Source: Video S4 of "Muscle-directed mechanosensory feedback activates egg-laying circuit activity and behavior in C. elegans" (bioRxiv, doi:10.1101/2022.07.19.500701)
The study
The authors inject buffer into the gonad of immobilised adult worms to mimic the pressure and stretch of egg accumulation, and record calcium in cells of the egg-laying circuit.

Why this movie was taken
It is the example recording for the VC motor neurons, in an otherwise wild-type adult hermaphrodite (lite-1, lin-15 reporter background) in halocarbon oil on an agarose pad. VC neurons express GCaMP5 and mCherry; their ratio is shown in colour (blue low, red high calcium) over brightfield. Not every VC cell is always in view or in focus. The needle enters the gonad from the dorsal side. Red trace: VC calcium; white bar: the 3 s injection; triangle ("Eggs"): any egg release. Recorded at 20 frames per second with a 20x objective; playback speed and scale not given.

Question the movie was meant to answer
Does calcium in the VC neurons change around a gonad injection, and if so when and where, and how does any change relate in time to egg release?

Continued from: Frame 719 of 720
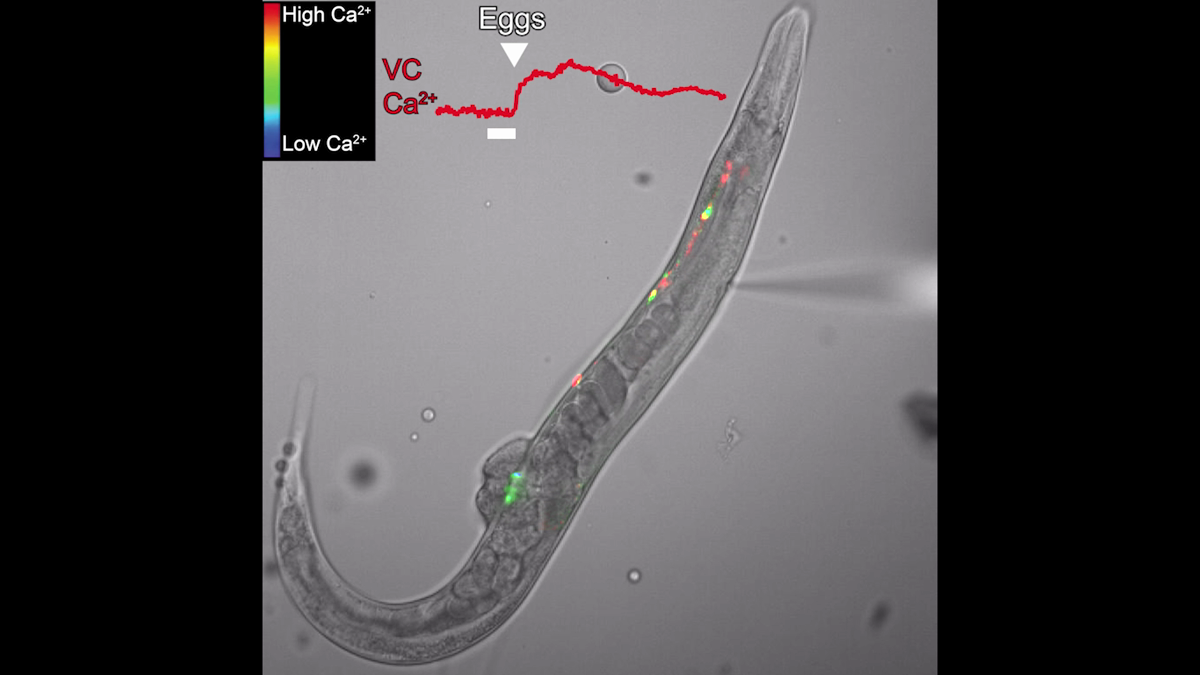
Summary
VC motor neurons contact vulval and body wall muscles and, from other work, are active at every egg release [PMC5142809]. Here, filling the gonad engages them. Times use the 3 s injection bar as a scale. For about 5 s the VCs rest while embryos pack the uterus. Injection (about 5.5–8.5 s) inflates the gonad arm, displaces uterine embryos and spreads the presumed VC4 and VC5 cell bodies about a quarter farther apart, while their calcium stays low. Presumed VC3 starts to rise first; about half a second later, as injection ends, the VC4/5 processes rise steeply, and the first embryo emerges roughly a fifth to a quarter of a second after that. At least four eggs leave one at a time over roughly 2 s, about every half to two-thirds of a second, through stored pressure and probably vulval muscle contraction. Laying then stops with many embryos retained, yet VC calcium stays high and peaks near 14 s. The trace declines to a little over a third of peak by about 24 s, bumps up slightly, then reaches about 30% at 30 s. The bump probably owes much to off-cord signal and focus. The long tail probably reflects slowly fading stretch, muscle or synaptic drive.

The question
This movie answers the timing clearly for one worm, but the location and cause only partly. The trace is flat through the injection until its end (frames 129–197), though presumed VC3 climbs from about frame 183. Vulval VC calcium rises at frames 197–199 and the first egg appears at frame 203. Egg emergence therefore did not start it, though an embryo pressing from inside could have. Calcium stays high through laying (frames 203–249), peaks again without eggs (near frame 338), then falls slowly. The strongest responses are at the vulval processes and presumed VC3, with a slower rise in the next cell toward the head. Without muscle or HSN recordings in this worm, direct stretch cannot be separated from muscle feedback or synaptic drive. In the study's recordings of other animals, vulval muscle calcium climbs before eggs emerge, whereas HSN calcium climbs mainly after the first egg, which makes muscle feedback plausible and HSN drive less likely as the trigger.

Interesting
1. The vulval region is stretched, and presumed VC3 starts to rise, before the VC4/5 processes fire. VC3 also stays high while those processes return to intermediate, near their starting ratio. VC3 may receive different input or be strained sooner. Confidence is fairly high for the order, low for the cause. Imaging with separate regions per cell during graded stretch would test this.

2. VC4/5 processes rise before the cell bodies, while the posterior body responds weakly at first and gains ratio later. Calcium may enter locally near vulval synapses or stretched neurites. Processes appear to recover last, but they sit at the top of the displayed range, so that order is not established. Confidence is moderate for the early lead. Fast volumetric imaging of raw ratios, with synaptic release blocked or vulval muscles silenced, could separate these sources.

3. A second, larger VC rise occurs after laying stops, with embryos retained. High VC calcium is thus insufficient for expulsion here, as when VCs are activated optogenetically [PMC5142809]; it might reflect residual stretch or failed vulval contractions. Confidence is high for the mismatch, low for its meaning. Simultaneous VC and vulval muscle calcium imaging, with graded injections, would test it.

